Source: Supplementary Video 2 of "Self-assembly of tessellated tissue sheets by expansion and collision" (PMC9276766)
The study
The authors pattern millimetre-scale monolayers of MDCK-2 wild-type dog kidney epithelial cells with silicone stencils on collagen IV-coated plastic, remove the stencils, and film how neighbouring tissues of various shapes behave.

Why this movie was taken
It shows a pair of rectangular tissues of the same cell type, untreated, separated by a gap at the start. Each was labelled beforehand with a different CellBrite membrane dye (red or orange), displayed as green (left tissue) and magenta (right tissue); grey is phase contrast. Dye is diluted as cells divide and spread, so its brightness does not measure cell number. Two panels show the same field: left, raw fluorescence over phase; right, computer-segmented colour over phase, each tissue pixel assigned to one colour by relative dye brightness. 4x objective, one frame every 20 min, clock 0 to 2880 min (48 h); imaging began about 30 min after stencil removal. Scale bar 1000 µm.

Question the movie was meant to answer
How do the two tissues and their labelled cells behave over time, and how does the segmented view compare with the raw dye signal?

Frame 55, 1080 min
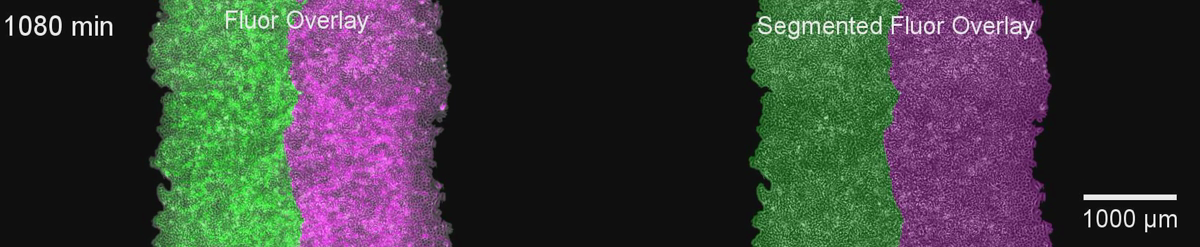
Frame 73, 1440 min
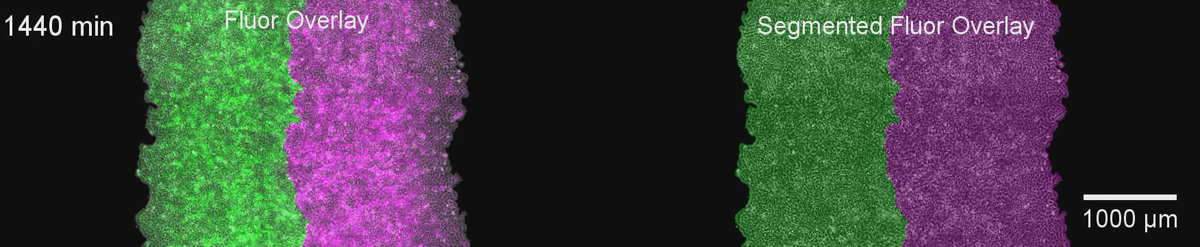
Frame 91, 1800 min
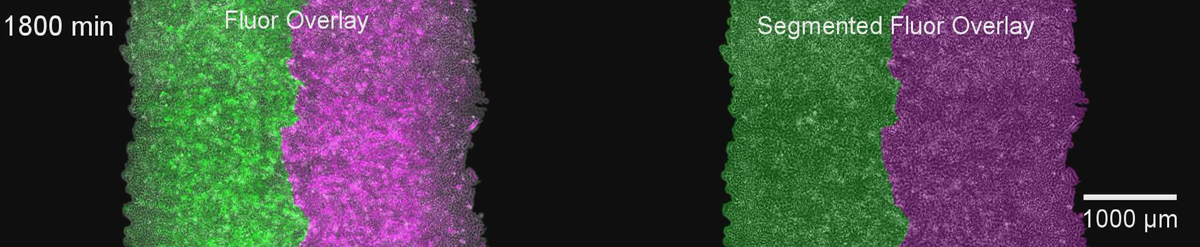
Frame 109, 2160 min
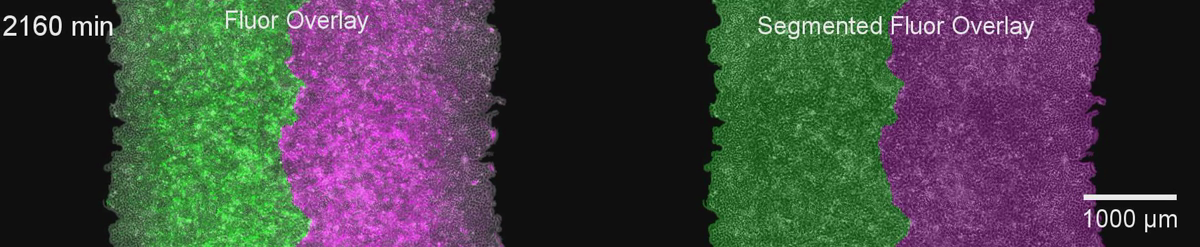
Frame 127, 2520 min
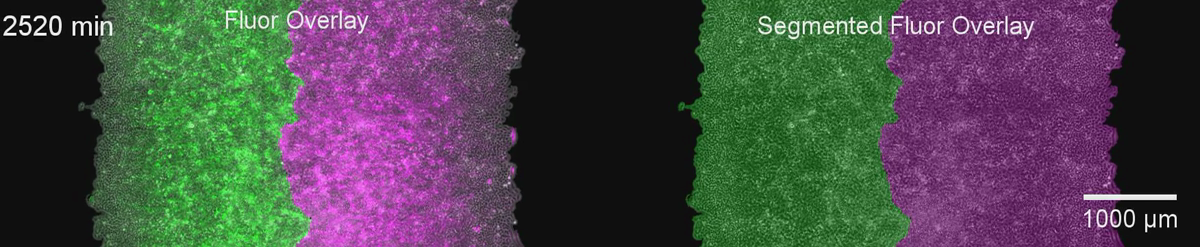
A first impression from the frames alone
Two marked border cells converge along the front and end up flanking one shrinking recess. Seen: besides the known dye-retaining front cell, a second can be followed at the border from about 980 min to at least 2540 min. Measured along the front on the close-ups (about 3.8 µm per pixel), the pair is roughly 0.8 mm apart at 980 min, 0.65 mm at 1440, 0.5 mm at 1800 and 0.35 mm at 2160, then holds at about 0.33-0.37 mm to 2540. The upper cell slides toward the recess by nearly 0.3 mm and the lower by nearly 0.2 mm while both move outward. The notes treat the front as purely outward motion. Inference: border cells move along the normal of a curved front, or the concave border contracts, so the edge between them shortens and cells leave the edge for the bulk. This would level the front by focusing cells into recesses. The plateau after 2160 min, while a cleft remains between them, suggests a limit to the convergence.

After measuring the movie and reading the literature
Marked edge cells converge on one dent
As a sheet of kidney cells spreads, one pair of marked cells on either side of one dent in its outer edge is carried together (about 0.77 to 0.35 mm apart in 19 hours) along with roughly 300 µm of tissue behind them, and drifts slightly apart again once the dent has closed.

What cannot be settled comes first: forces and myosin were not imaged, no second spontaneous dent could be tested in another movie, and the geometric account under-predicts this case.

What is seen. One pair of brightly dyed cells sits on the right-hand tissue's outer border, one either side of one dent. The upper is followed throughout; the lower is secure only from frame 60 (1180 min), because a similar cell merged with the border at frames 57-59. From 1200 to 2320 min they approach from 0.77 to 0.35 mm. Two corrections: the claimed plateau is a minimum, followed by separation to 0.44 mm at 2880 min; and the dent narrows into a cleft before filling, closing at about frames 120-124.

The tissue moves, not just two cells. Optical flow gives most of the closing in the first 16 px from the edge, about half at 16-30 px, and almost none beyond 30 px, about 330 µm. This is also the most extreme place: with the same spacing and frames, 4 of 41 edge pairs on the right closed this strongly, all at this dent, and 0 of 30 on the left.

Is it general? Direction, mostly. Flow along the edge follows the slope of the front on the right (r = 0.62-0.79) and weakly on the left (0.22-0.44). Edge tracers closed in 18 of 23 recess windows, 14 of 18 without this dent; these revisit about nine places. The notch between two circles in Video 3 behaves likewise until it flattens, though there the interior moves too. Against: bulges opened in only 10 of 18 windows, near chance.

Size, no. Slopes predict 18-29 px of the 40 px closing, and the later separation has the wrong sign. Nor is the excess a rule: closing exceeded prediction in 9 of 23 windows. A collective stream beside the upper cell or cable contraction could supply the rest. Edge cells entering the bulk is suggested by advected tracers, with one counter-example outside the pair, and no cell was followed.

Standing. The source paper assumes constant normal expansion, from which narrowing of dents follows; its figures show shape, outward velocity, speed and collision-boundary roughness, not cell paths along the outer edge. The nearest paper I opened, PMC4510701, reports curvature-dependent MDCK edge movement with forces parallel to concave edges. What is left as new is one tracked pair. A real, mostly expected consequence of known front behaviour, about 60% likely to be mainly geometric.

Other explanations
1. Collective stream or swirl beside U (about 20% as main driver). For: a strong downward patch at 16-30 px depth, frames about 70-100, next to U; this recess is the extreme of both borders; U exceeds its slope prediction. Against: L moves the opposite way; slope relation holds elsewhere.
2. Contracting edge cable (about 15%). For: known at MDCK concave edges with edge-parallel force dipoles (PMC4510701). Against: closing undiminished at 8-16 px and half at 16-30 px, though a coupled sheet could transmit an edge pull. Deciding test (myosin, traction, laser cut) cannot be run here.
3. Identity swap of L: possible before frame 60, no sign of one after; 0.77 to 0.35 mm survives without the early part.
4. Stage drift or display effect (under 5%): cancels in a separation; opposite motions seen by flow and by tracking.
Side claim, cells leave the edge for the bulk: suggestive only. Of 17 flow-advected edge tracers, those starting between the cells end about 9-32 px behind the front, deepest near the cleft axis apart from one at 32 px; but one tracer outside (y 100) also ended 16 px deep, the other outside ones near 5-7 px. No single cell was followed inwards.

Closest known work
Nearest: PMC4510701 (passages read): MDCK gaps with concave and convex edges; concave edges advance faster, with cables and force dipoles parallel to the edge. Same: edge curvature governs motion and lagging regions catch up. Differs: edge speed and force at imposed gaps, not marked-cell paths on a spontaneous recess.
PMC7498264 (passages read): source group's earlier work; normal edge speed about 30 µm/h, roughly curvature-independent above about 1 mm radius, early fingers that diminish. Gives the geometric rule; no recess tracking.
PMC9276766 (source, opened): constant-normal-velocity model.
PMC4831833 (passages read): cells at concave cross intersections move diagonally outward; imposed corners, passages read mainly MCF7.
PMC12527913 (passages read): purse-string-like movement at concave edges; subcellular focus.
PMC3591275, PMC6110746: search results only.
Left as new: one tracked pair showing along-edge convergence and later separation at a spontaneous dent.

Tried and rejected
First automatic track of L jumped to an inner dyed cell before frame 60; the edge-restricted retrack also failed there; those values are not used. Left-border depth map corrupted by the clock after about frame 97; left tests use y of about 48 or more. Local curvature against convergence rate is weaker than slope against velocity on the right. Expected mirror effect at bulges not confirmed by count (10 of 18 open). General excess over geometry not confirmed (9 of 23). Slope relation absent in frames 0-24. Videos 1, 5 and 6 cannot test the outer front. Myosin and traction not imaged.

